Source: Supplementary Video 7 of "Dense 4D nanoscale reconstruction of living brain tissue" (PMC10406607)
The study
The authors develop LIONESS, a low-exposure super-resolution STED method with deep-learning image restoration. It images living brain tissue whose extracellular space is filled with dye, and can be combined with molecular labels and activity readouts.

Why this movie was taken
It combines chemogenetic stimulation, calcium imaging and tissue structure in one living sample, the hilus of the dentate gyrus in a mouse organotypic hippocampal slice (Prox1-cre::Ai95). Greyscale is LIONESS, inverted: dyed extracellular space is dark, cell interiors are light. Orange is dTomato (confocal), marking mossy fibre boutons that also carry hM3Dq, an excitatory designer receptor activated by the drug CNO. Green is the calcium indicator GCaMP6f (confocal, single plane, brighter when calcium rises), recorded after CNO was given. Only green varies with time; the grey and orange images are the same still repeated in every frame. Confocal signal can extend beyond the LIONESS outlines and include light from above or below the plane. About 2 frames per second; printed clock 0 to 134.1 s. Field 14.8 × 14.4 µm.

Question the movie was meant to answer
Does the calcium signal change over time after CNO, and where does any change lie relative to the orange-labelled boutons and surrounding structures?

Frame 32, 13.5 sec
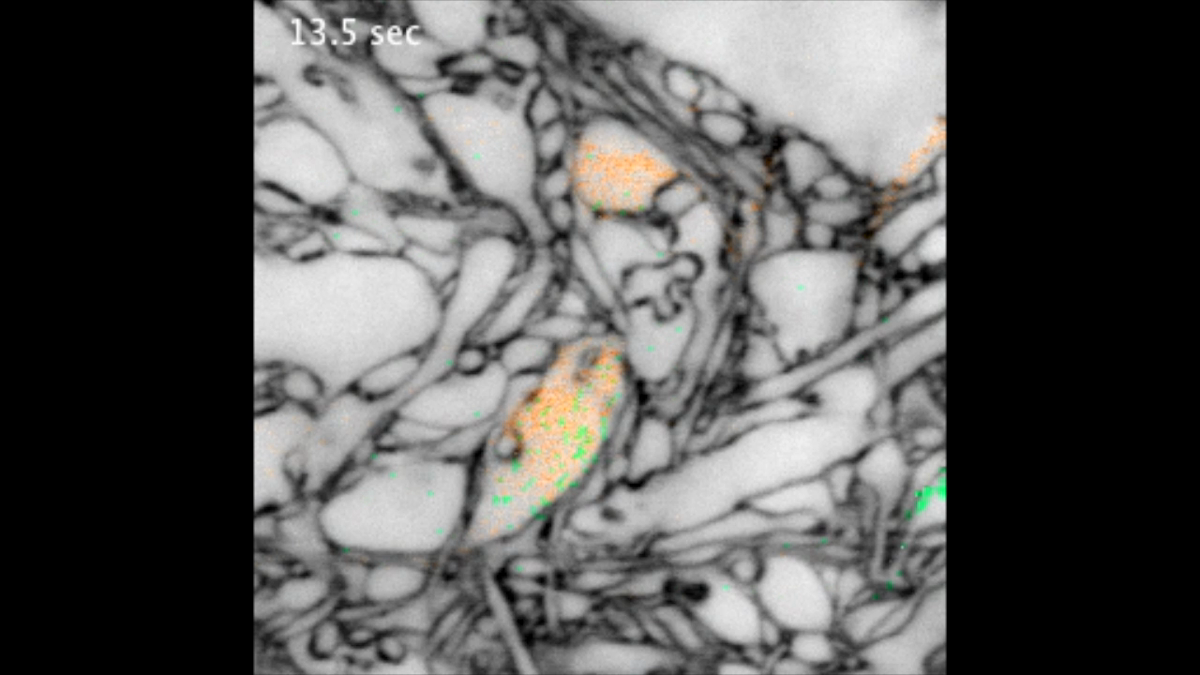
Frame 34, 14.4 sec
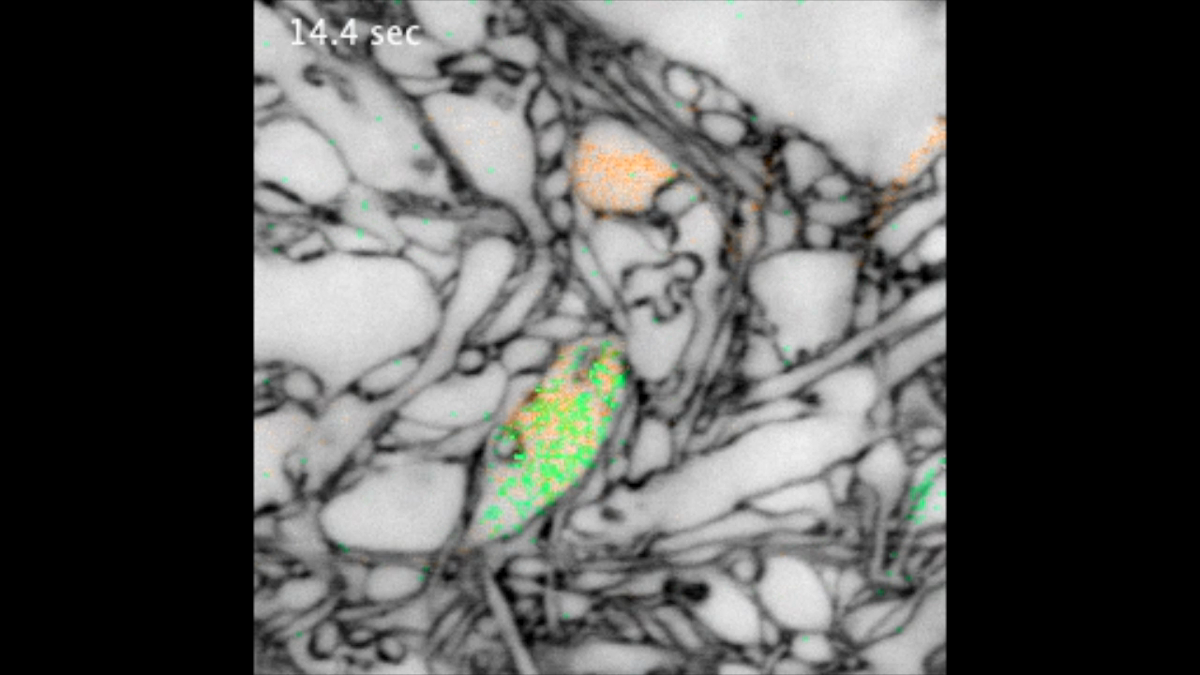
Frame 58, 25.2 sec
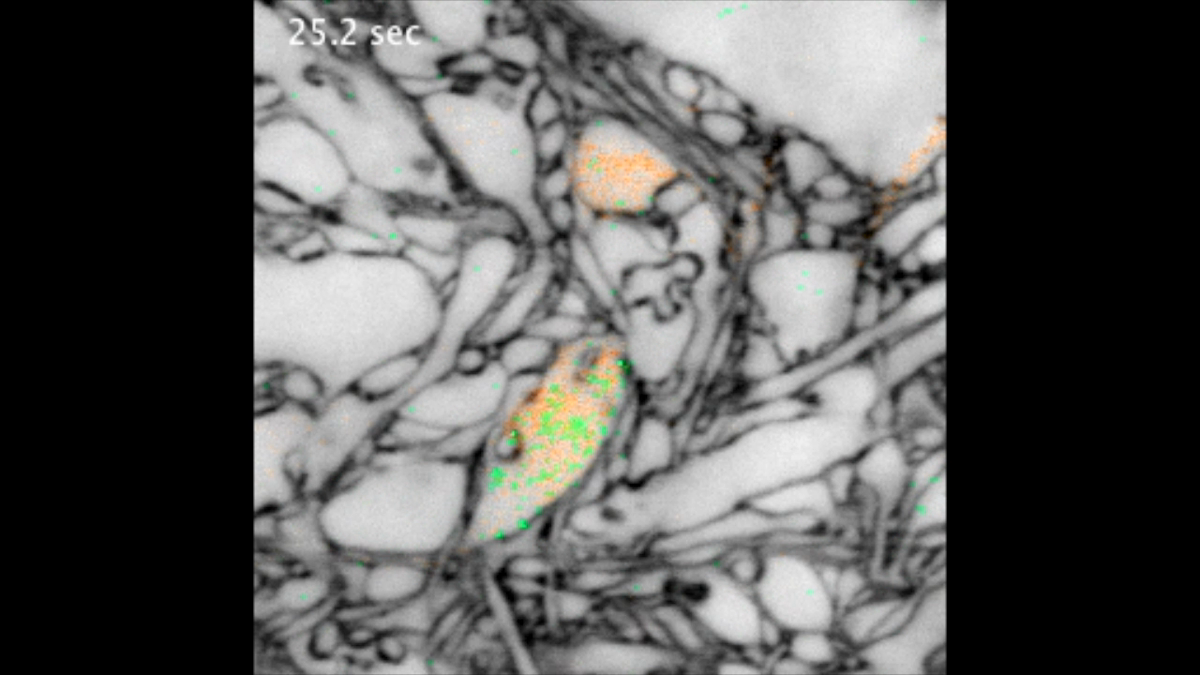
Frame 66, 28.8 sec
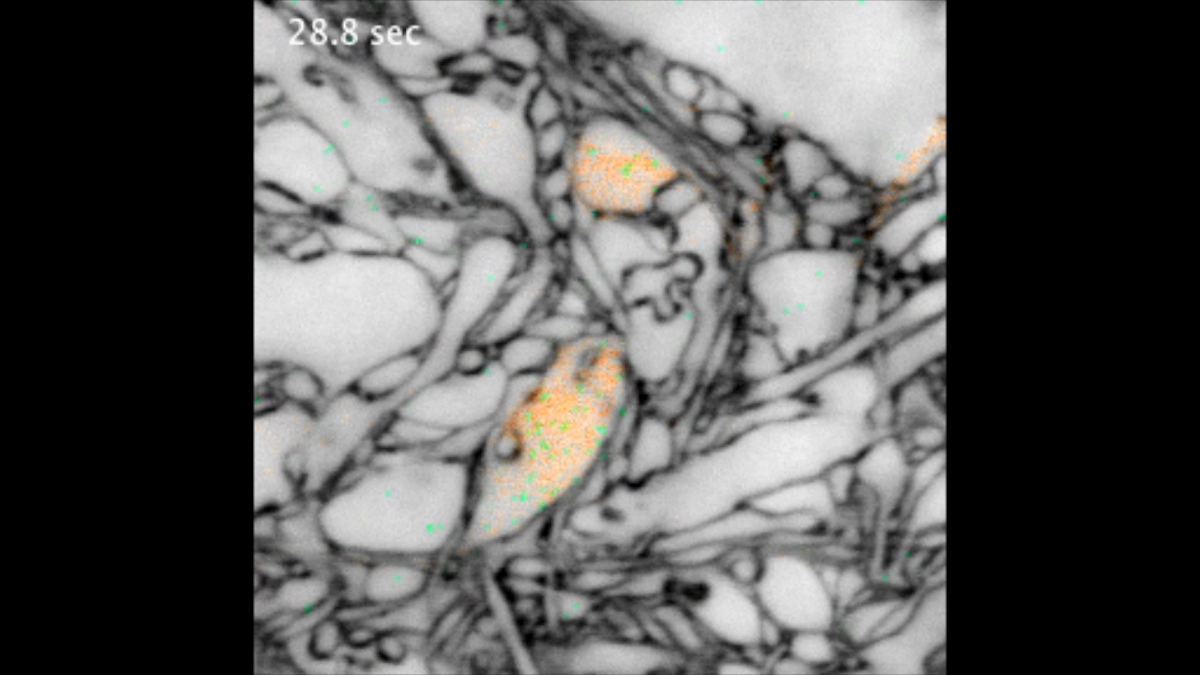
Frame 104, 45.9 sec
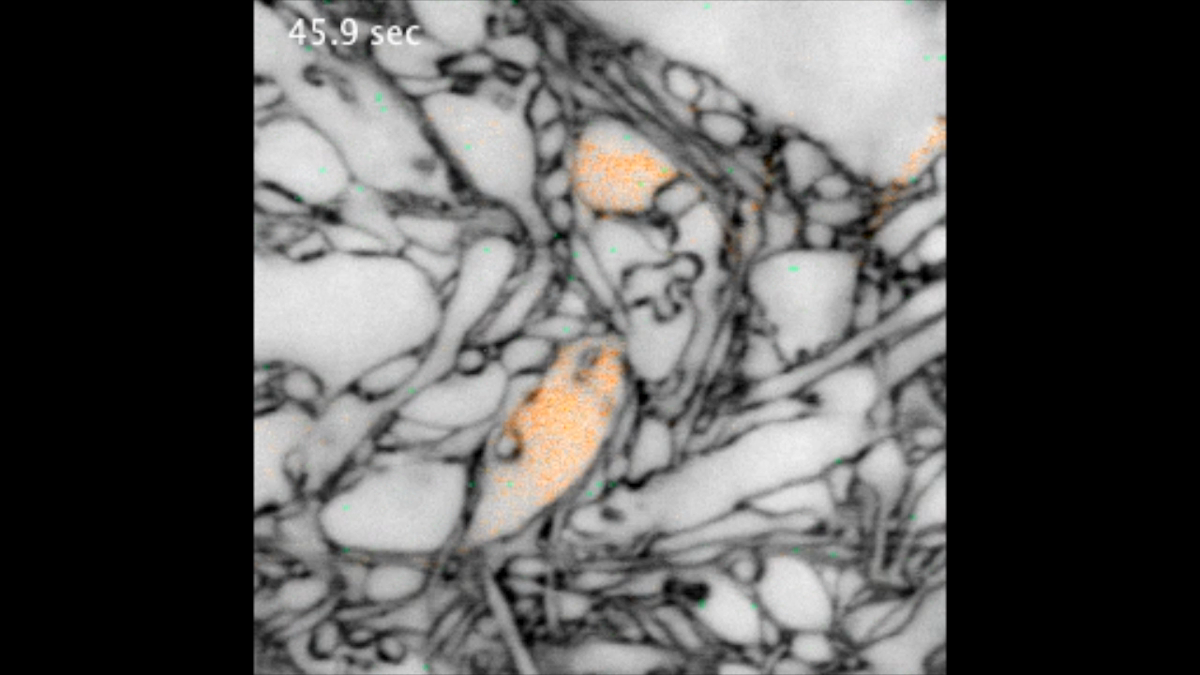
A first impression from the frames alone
One bouton alternates calcium episodes of over 20 s with more than a minute of silence, and both episodes end in rebounds. Seen: GCaMP6f fills the bouton from 13.5-14.4 s, declines with rebounds (22.5 s, 30.6 s after near-clearance at 29.7 s), rests from about 35 s, then repeats from 107-108 s with late rebounds (126.9, 129.6 s). Known: single-spike calcium in these boutons decays in about half a second, so each episode needs repeated entry or release. Inference: a steady agonist produces spells of bursting, not steady firing, perhaps through Gq-modulated excitability, network bursts or a store refill cycle. Two episodes do not establish a period.

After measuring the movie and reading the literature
Bouton calcium episodes are real; clock overstates them
After the drug, one nerve terminal showed two long jagged calcium episodes with silence between, but the paper already plots this, and its figure and frame rate indicate that the movie's clock overstates times about 1.8-fold, so the first episode lasts about 12 seconds and the silence about 40.

What cannot be tested comes first: nothing here shows what drives these episodes. There is no pre-CNO baseline, no receptor-negative recording, no voltage and no store blocker. The count is one bouton, one movie and two episodes, only one of them complete.

The observation itself is real. In the large dTomato-marked mossy fibre bouton, GCaMP6f signal sits flat, jumps within one or two acquisitions, falls in a sawtooth, goes silent, and does it again. Against a quiet stretch that never exceeds 3.3 SD, the peaks reach 197 and about 137 SD. The late rebounds hold up: acq 33 to 34 rises from 3.1 to 19.3 and acq 140 to 141 from 5.6 to 15.4, in all thirds of the bouton and without a background step.

The durations do not hold up. The file has 150 acquisitions stamped 0.9 s apart. Figure 5a labels the same images 7.5, 8.0 and 17.0 s where the movie says 13.5, 14.4 and 30.6 s, and its trace ends at 75 s. Caption and Methods say about 2 Hz, and pixel size and dwell give at least 0.43 s per frame. The movie clock very probably overstates time 1.8-fold. Corrected, the first episode lasts about 12 s, the silence about 40 s, and onsets are 52 s apart.

On cause, the evidence is mixed. A right-edge structure with no measurable dTomato starts in the same acquisition as the bouton in two of two episodes, which favours a network event. Against that, three of four other active sites start later, and none of the four rebounds is clearly shared, which favours this cell bursting by itself. I lean to repeated spike bursts within network episodes (about 50%), over autonomous hM3Dq-driven bursting (about 30%) and a store cycle (about 12%). Repeated input is inferred because single-spike bouton calcium decays with a time constant near half a second, with a different dye. Hippocampal cultures produce spontaneous ictal events over 10 s. In cortical cultures, 3 uM CNO enlarged and, in younger cells, prolonged events without making them more frequent. Gabazine-driven bouton events in this paper are single-peaked and near baseline in 2-3 s (3 of 3), a contrast in drug and region, not a control.

The paper already plots the whole pattern, rebounds included, in the Figure 5a inset. Video 8 adds structure but no calcium. The finding is not new; what remains is a clock warning for anyone timing events from Video 7 and a note on one co-starting unlabelled site.

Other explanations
1. Bursting of the labelled cell itself, driven by hM3Dq (about 30%). For: dTomato-2A marks receptor expression; CNO present; rebounds are private to this bouton (0 of 4 clearly shared). Against: the apparently unlabelled co-onset site in 2 of 2 episodes, unless it is a dim or out-of-plane branch of the same axon, or is recruited by this cell (optogenetic granule-cell drive recruited opsin-negative mossy cells, PMC11802742). Not testable: no pre-CNO baseline.
2. Gq/IP3 store release or refill cycle in the bouton (about 12%). For: Gq receptor; slow, private decay with rebounds. Against: sharp onset shared with another process. Needs thapsigargin; not testable.
3. Artefact of focus, laser, codec or display (about 3% for the episodes). Against: background without matching steps, effect confined to structures, paper's own trace shows the same events. The display exaggerates the clearing at acq 33: the inset dips to about 1.5, its quiet level is about 1.1.
Remaining about 5%: other causes.
Fixed period: untestable with 2 onsets.
Separately, timing: movie clock wrong (0.9 instead of 0.5 s), about 93%.

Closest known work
Nearest: PMC10406607 (source, opened): same recording, plotted in the Fig. 5a inset. What is left as new is only the clock mismatch and the co-onset of one unlabelled site; neither is a biological discovery.
PMC11962018 (opened): hM3Dq + 3 uM CNO + GCaMP6m in rat cortical slice cultures, spontaneously active before CNO. CNO raised amplitude and, at DIV 10-11, prolonged events without raising their number. Differs: somata, cortex, pre/post baseline.
PMC7685170 (opened): mossy bouton calcium, single-spike tau 492 ms. Differs: evoked, CA3, synthetic dye, no DREADD.
PMC5321418 (opened): spontaneous ictal events (defined as over 10 s) in organotypic hippocampal cultures. Differs: electrical, CA3, no boutons.
PMC11802742 (opened): granule-cell optogenetics in slice cultures recruits some opsin-negative mossy cells.
PMC6860986 (opened, abstract and passage): dose-dependent hM3Dq effects in CA1. PMC12097467 (opened, passages): optogenetic granule-cell drive of mossy cells. PMC9907395 (not opened): calcium influx in mossy terminals.

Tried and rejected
Whole-field brightness or focus change at the rebounds: rejected. Duplicated or spliced frames: doubled, but acquisitions are continuous; keyframes every 30 frames leave slight residue. Propagation along the bouton: none resolved at this rate. My earlier claim that the other sites in episode 2 support a shared network event was weakened by a check: 3 of 4 start late, and the rebounds are not clearly shared. Lag correlation of bouton and right edge peaks at -1 to -2 acquisitions (0.84, 0.83), read as earlier ending, not conduction delay. The small bouton's 11-acquisition lag in both episodes is n = 2 with a weak first onset (9.2 SD); not claimed as a rule. Ten literature searches gave no direct match for prolonged mossy-bouton episodes under hM3Dq.

